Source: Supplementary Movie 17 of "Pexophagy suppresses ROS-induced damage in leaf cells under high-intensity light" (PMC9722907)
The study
The authors use Arabidopsis thaliana leaves to ask how plant cells deal with peroxisomes under strong light and what autophagy genes do in this. They compare wild type with autophagy-defective mutants such as atg2 and atg7.

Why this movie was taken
It belongs to the part that looks at peroxisomes and the vacuolar membrane together in leaf mesophyll cells after high-intensity light (1000 µmol m−2 s−1, blue and red LED; 16 h in the related experiments). Green is Venus-VAM3, a vacuolar membrane marker; magenta is RFP-PTS1, which labels peroxisomes. It is one of a pair of movies (16 and 17) comparing wild type and atg7; from the order this one is probably atg7(p4), but its full legend was not available. Confocal time-lapse, single view, 10 frames, 5 s apart; the printed clock runs from 00:00 to 00:45 (min:s). A white arrow marks a site to follow. A scale bar is drawn in the first frame; its length is not given here (10 µm in the paper's similar movies).

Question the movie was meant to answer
How do peroxisomes and the vacuolar membrane behave relative to each other over time after high-intensity light?

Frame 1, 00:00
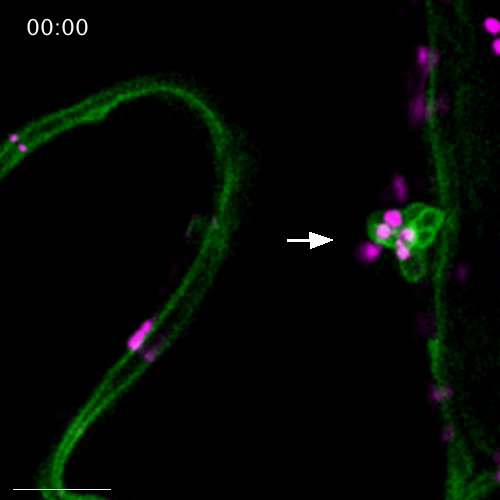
In a leaf mesophyll cell, a large central vacuole presses the cytoplasm into a thin layer, and the vacuolar membrane (tonoplast) divides the two. Peroxisomes, filled with imported RFP-PTS1, lie in that layer beside chloroplasts, which are unlabelled here. Peroxisomes oxidise photorespiratory glycolate, producing H2O2 that catalase removes; strong light can overload and damage them. Plant cells clear worn-out peroxisomes by pexophagy, delivering them to the vacuole for degradation. ATG7 drives the lipidation of ATG8 that autophagic membranes need, so if this is atg7, as the movie order suggests, the test is how far peroxisomes and tonoplast engage without it.

After high light, Venus-VAM3 still outlines long, continuous tonoplasts. One runs past the arrow; away from it two run side by side, probably those of adjoining cells with the walls between them. Some peroxisomes are scattered along all of them. At the arrow, four peroxisomes lodge in a knot of small, closed VAM3-bounded compartments beside the tonoplast, and a fifth touches its outer edge. VAM3 is about two to three times brighter in the knot than in the tonoplast, as in the multilayered vacuolar "bulbs" of other Arabidopsis cells (PMC4411111), so the membrane is probably folded; sticky fluorescent tags may encourage such bulbs. The fifth peroxisome carries no VAM3, but the four overlap it, so contact is close, although one optical section cannot separate attachment from engulfment. The cluster could be damaged peroxisomes stalled before uptake, an aggregate of the kind known in atg2, atg18a and atg7 leaves (PMC9110829), or a chance gathering in a cytoplasmic pocket.

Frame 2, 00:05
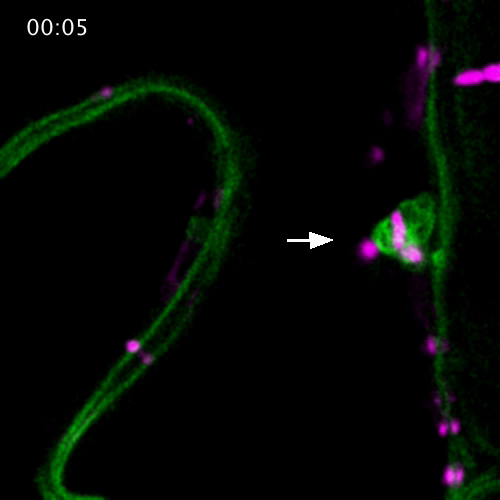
The membrane knot holds its place but reshapes within five seconds, so it is a fluid assembly of tonoplast and peroxisomes rather than a rigid aggregate. Its separate VAM3-bounded rings have become a compact, foam-like mesh, and a narrow gap now parts it from the main tonoplast in this plane, though they may still connect above or below.

Most of the peroxisomes there now appear as a rod across the mesh with a rounder body at its end, while one stays at the outer edge. The rod could be one elongated peroxisome, several lined up, or one blurred by moving during the scan. Fewer distinct bodies therefore does not show degradation; some may have left the plane.

Elsewhere along the tonoplasts many peroxisomes have changed position, probably carried by actin–myosin streaming. Against that traffic, the cluster's persistence slightly favours local retention over a passing encounter, but uptake into the vacuole is not shown.

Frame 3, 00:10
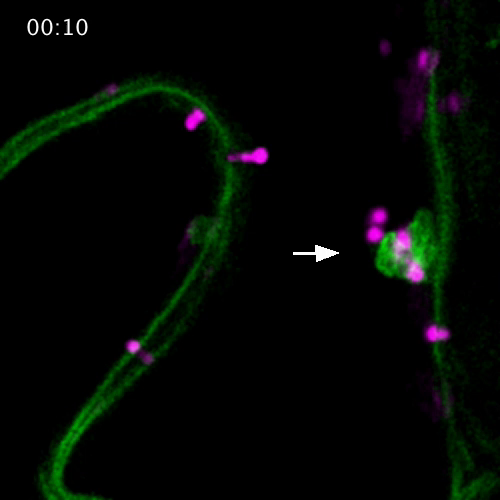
The membrane knot and the peroxisomes within it now travel together, which suggests they are physically coupled. Over five seconds the VAM3 mesh slides along the tonoplast by about 1.7 µm, taking the scale bar as 10 µm, and the embedded peroxisomes move with it by about the same distance while the main tonoplast hardly shifts. The gap noted at 00:05 has largely closed, so it was no lasting detachment. The mesh compartments are less distinct, probably because they refolded or tilted in the optical section.

The former rod now reads as two brighter bodies joined by fainter signal, which favours several lined-up peroxisomes over one long organelle, although fission is possible. Two round peroxisomes now flank the knot's outer side where there was one. They lie opposite to the direction in which the mesh moved and carry no VAM3, so they may be only loosely held or newly arrived.

At the paired tonoplasts, a peroxisome with a thin tail appears on the face toward the knot; the tail is either a membrane extension or motion during the scan. Farther along, a close pair of peroxisomes, one on each of the two tonoplasts, stays fixed without any knot, so persistence alone does not mark peroxisomes for uptake.

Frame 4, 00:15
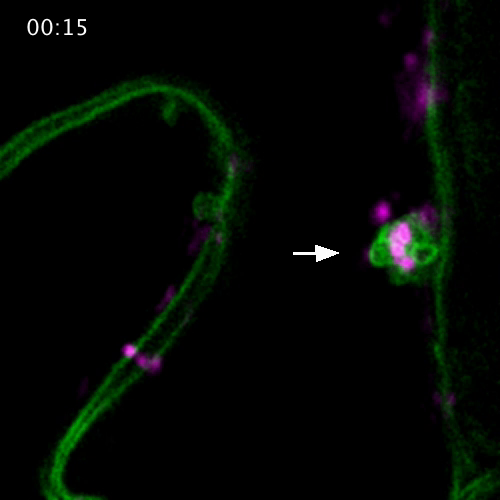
The membrane knot retains its peroxisome core while its compartments reshape around it, strengthening the case for a coupled assembly. Two VAM3-bounded rings with dark interiors are clear again on either side of the core, so the loss of outlines at 00:10 was probably refolding or tilt rather than lasting fusion. The peroxisomes now form a compact column of about three bodies, supporting a lined-up group. They lie between the rings, whose interiors contain no visible RFP-PTS1; the tonoplast may wrap the column itself, but overlap in one section cannot show engulfment.

The outer peroxisomes behave differently: one of the two remains, dimmer, while a faint body appears on the knot's tonoplast-facing side, perhaps newly arrived or entering focus.

Elsewhere, the tailed peroxisome and two close pairs have left the plane, but one pair persists with another body beside it. The other cell's tonoplast carries small VAM3 bulges without bright peroxisomes inside, so such folding need not depend on a peroxisome cluster.

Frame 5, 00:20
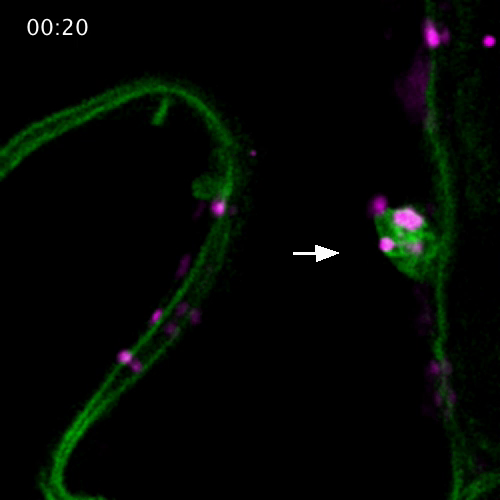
The peroxisomes rearrange inside the knot without leaving it, so they are held as a group but not locked in position. The column has broken up: a bright pair, or one larger body, now sits at the knot's upper end, a round peroxisome lies at its outer edge, away from the main tonoplast, and a fainter one is deeper in. The edge body may have come from the column, or may be the faint one beside the left ring at 00:15, now in focus.

The VAM3 rings have given way to a dense mesh, probably because the membrane refolded or a different level is in the plane. The mesh now lies broadly against the main tonoplast and has slipped back toward the place it held before 00:10, so the earlier slide was not the start of steady transport. The outer peroxisome stays close by, while the faint tonoplast-facing one is no longer visible. RFP-PTS1 in the core persists, so the peroxisomes are still there, but this cannot rule out uptake: in animal cells RFP resists lysosomal breakdown (PMC9385206) and would outlast delivery.

In the other cell, one VAM3 bulge becomes a thin strand, and a peroxisome appears at another's base, without a cluster. The close pair straddling the two tonoplasts persists, shifted slightly along them.

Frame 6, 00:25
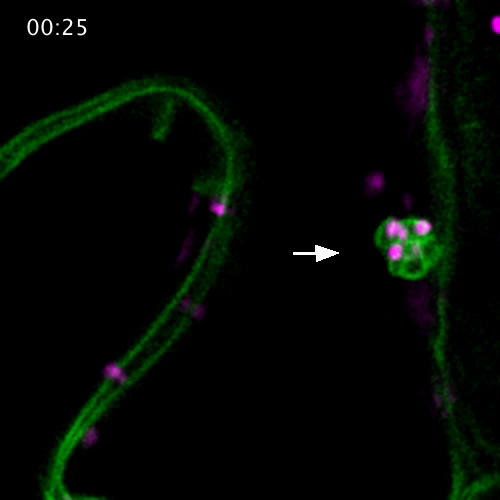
The knot opens into compartments again and its peroxisomes spread apart within it, so five seconds is enough for the assembly to rearrange without coming apart. The dense VAM3 mesh becomes a rounder cluster with clear rings at its lower and outer margins, and it still touches the main tonoplast. This repeated return of rings argues against lasting fusion.

The large bright body from 00:20 has probably separated into a close pair and a single peroxisome. With the edge body and a faint deeper one, about five peroxisomes are now visible. VAM3 borders nearly all of each of the brighter ones in this plane, which fits wrapping, but open folds would look similar.

The outer peroxisome, with no visible VAM3 around it, moves about 2.5 µm clear of the knot and dims as if leaving the plane, which supports its being loosely held. That is far slower than free peroxisome streaming, which runs at 1.5 to 7 µm per second in Arabidopsis (PMC4740372), so it is not simply swept away.

In the other cell, the tonoplast strand lengthens slightly. The close pair on the two tonoplasts moves farther along, still together.

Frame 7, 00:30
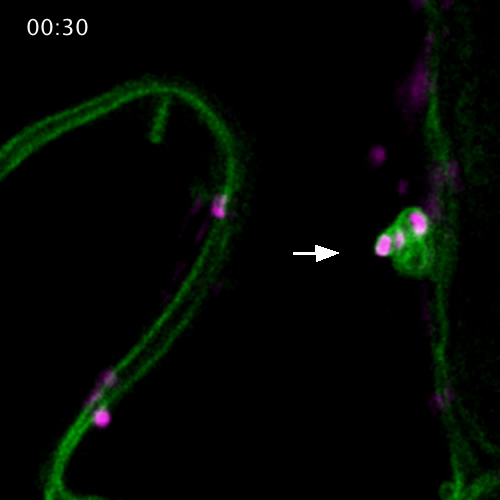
The assembly changes shape again without releasing its peroxisome group, so membrane and peroxisomes still behave as a flexible, coupled unit. The VAM3 knot loses its outer lobe and becomes a tapered body broad against the main tonoplast, with one dim compartment still visible. Three RFP-PTS1 bodies now span it: one at the protruding outer tip, a fainter one behind it, and an elongated one near the tonoplast. About five were visible before, but some may have merged in the image or left the plane.

VAM3 forms a thin ring around the tip peroxisome, weakest on its lower outer side, and a clear rim around the elongated one. Each therefore seems to occupy its own membrane pocket, closed or nearly so in this plane, rather than merely lying against a fold. A pocket still open above or below would look the same.

The loose outer peroxisome and a small faint body above the knot move farther away, sharpening the contrast with the retained group. Diffuse peroxisome signal appears where the knot meets the tonoplast, probably passing traffic. In the other cell, the strand persists, but peroxisomes have rearranged enough that the former close pair can no longer be followed confidently.

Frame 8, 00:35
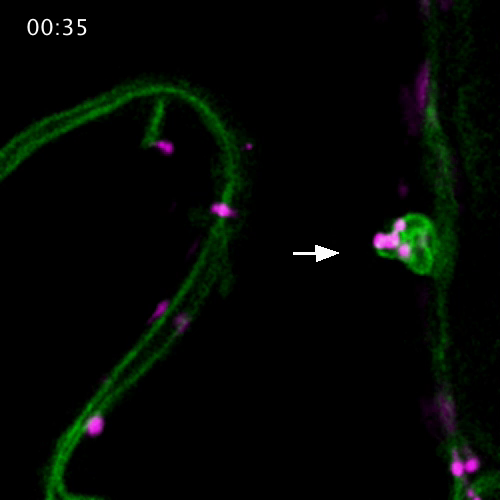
The peroxisomes gather again on the outer side of the knot, while the VAM3 membrane on the tonoplast side opens into clear, curved compartments. The group can therefore spread and regather in seconds without dispersing. About four touching RFP-PTS1 bodies are now visible, so the three at 00:30 were probably an undercount, not a loss. The bright body near the tonoplast is gone from there, and it may have moved into the group or out of the plane. The thin ring seen around the tip peroxisome at 00:30 is no longer complete: VAM3 loops beneath it but does not visibly close over it. The pocket may have opened, or tilted in the plane, so the earlier ring was not a sealed, lasting enclosure in view. The compartments remain largely free of RFP-PTS1, so there is still no sign of uptake.

The loose outer peroxisome is no longer visible, and the small faint body above the knot has barely moved.

In the other cell, a peroxisome appears at the strand's free end, which may mean a cytoplasm-filled strand that carries organelles, or only a passing contact. Another stays where it has been since 00:20, at the base of a fading bulge, without being enclosed. Elsewhere, new peroxisomes arrive along the tonoplasts, so traffic continues around the retained group.

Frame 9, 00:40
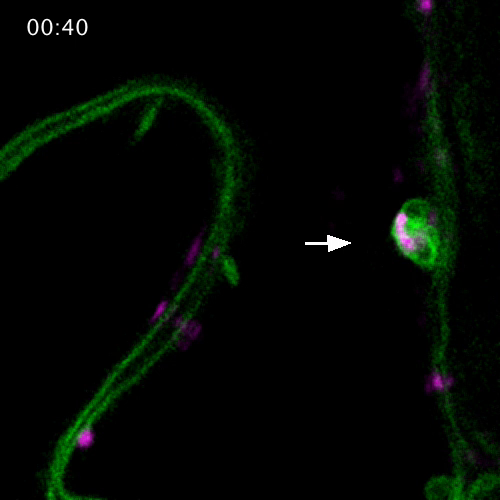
The peroxisomes settle deeper into the knot, and VAM3-bearing membrane now borders the whole group in this plane. The protruding tip seen at 00:35 is gone. RFP-PTS1 forms a curved band just inside the knot's outer edge, with VAM3 continuous along its outer side. The peroxisomes may have been drawn inward, or the flexible membrane may have folded around them. Neither proves engulfment, because an open cup could look closed in one section. The bodies are no longer separable, partly because this frame is noisier. The RFP-PTS1 in the plane is the lowest so far, but a drop within five seconds is better explained by peroxisomes moving out of the plane than by degradation.

The knot, with dark compartments on either side of its core, shifts by less than a micrometre and its peroxisomes shift along the tonoplast with it. That again fits physical coupling, and it brings the knot back to about where it sat at 00:00: it jostles around a fixed site rather than travelling.

In the other cell, the peroxisome has left the strand's end, so that contact was brief, and the one at the bulge's base has gone too. A separate VAM3 bulge sharpens on the opposite face of the paired tonoplasts, toward the knot, without bright peroxisomes inside, again showing that folding does not require a cluster.

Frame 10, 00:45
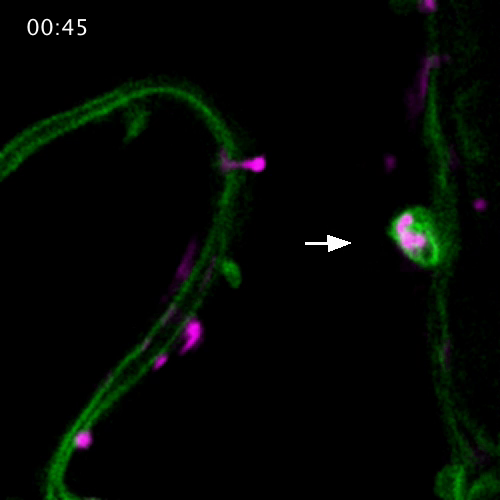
The peroxisome group stays lodged in the folded tonoplast to the end without being delivered visibly into the vacuole. The curved band of 00:40 thickens into a bent cluster of several bodies. VAM3 again borders the group on all sides in this plane; only a faint haze of RFP-PTS1, probably from another level, reaches beyond the lower outer margin. This fits a closed pocket or a deep cup whose mouth lies out of plane. In-plane RFP-PTS1 has partly recovered, so the dip at 00:40 was not degradation, and a dark compartment beside the core still contains no visible peroxisome. The knot now covers about a quarter less area than at 00:00, while its VAM3 is slightly brighter, so it has probably compacted, although a tilt could contribute.

At the paired tonoplasts, a tailed peroxisome newly crosses the membrane line. Its tail could be a peroxule, a thin extension that high light induces in Arabidopsis (PMC4740372), or motion during the scan. Meanwhile a round peroxisome farther along barely moves, and the bulge persists without one.

Over 45 seconds, the knot retains its peroxisomes while others pass. If this is atg7, close membrane association does not require ATG8 lipidation. Completing uptake might, but photodamaged chloroplasts can enter the vacuole in atg7 (PMC10156165), so only longer imaging beside wild type could test that.

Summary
Mesophyll peroxisomes carry out photorespiratory oxidation in the thin cytoplasm beside the vacuole, and strong light can overload them. Pexophagy would send damaged ones into the vacuole. At 00:00, VAM3 outlines intact tonoplasts, and at the arrow four RFP-PTS1 peroxisomes sit among small VAM3-bounded compartments that are probably folded tonoplast. This knot and its peroxisomes persist for all 45 s while changing shape at every interval. Compartments blur and reopen, and the peroxisomes line up (00:05–00:15), rearrange and spread (00:20–00:30), regather at one side (00:35), then lie deeper in the membrane (00:40–00:45). Membrane and peroxisomes shift together along the tonoplast, most clearly at 00:10 (about 1.7 µm if the scale bar is 10 µm), so they are probably coupled; but the knot slips back and ends where it began, as if anchored. It also shrinks by about a quarter in this plane. One outer peroxisome, without VAM3, instead drifts away at 00:25–00:30, and others move along the tonoplasts, probably by actin–myosin streaming. No peroxisome is seen released into the vacuole. RFP-PTS1 in the group varies as bodies cross the plane, and its persistence says little about degradation, because RFP can outlast delivery.

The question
The movie answers this partly. After high light, most peroxisomes move along or past the tonoplast, but one group stays lodged in a flexible fold of it. VAM3 rings the tip peroxisome at 00:30, opens at 00:35, and borders the whole group in this plane at 00:40–00:45. A single section cannot separate an open cup from a closed pocket. In the companion movie, probably wild type, VAM3 rings persist for minutes, but peroxisomes touch them for only some 5–15 s and move on; no cluster lodges. That fits peroxisome aggregation known in atg2, atg18a and atg7 leaves (PMC9110829), but it is one field each, with both genotypes unconfirmed. With one site, 45 s and no low-light control, this movie cannot show that light causes the association, or that atg7 blocks uptake.

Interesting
First, VAM3 forms a strand and bulges without bright peroxisomes (strand 00:25–00:30, bulges 00:15 and 00:45), as do rings in the companion movie. The tonoplast may fold independently and peroxisomes enter existing folds; fluorescent-tag stickiness can also promote such bulbs (PMC4411111). I am fairly sure of the bulges, unsure of the order. Longer 3D imaging of peroxisome-free folds, in low and high light and with a non-dimerising tag, would show which comes first.

Second, peroxisomes in the knot change places without dispersing, while a neighbour leaves. They may stick to one another as an aggregate, be tethered to the membrane, or simply be confined in a pocket. Retention is clear, its cause is not. Optical tweezers could test tethering, and actin inhibitors could show whether streaming drives the rearrangement.

Third, a peroxisome with a thin tail appears at nearly the same place beside the paired tonoplasts at 00:10 and 00:45, with a small speck of RFP-PTS1 there at 00:20 and 00:35. It could be one peroxisome lingering there and moving in and out of the plane, its tail a peroxule, or motion during scanning. Confidence is low. Faster 3D imaging with a peroxisomal membrane marker and labelled actin would distinguish these.

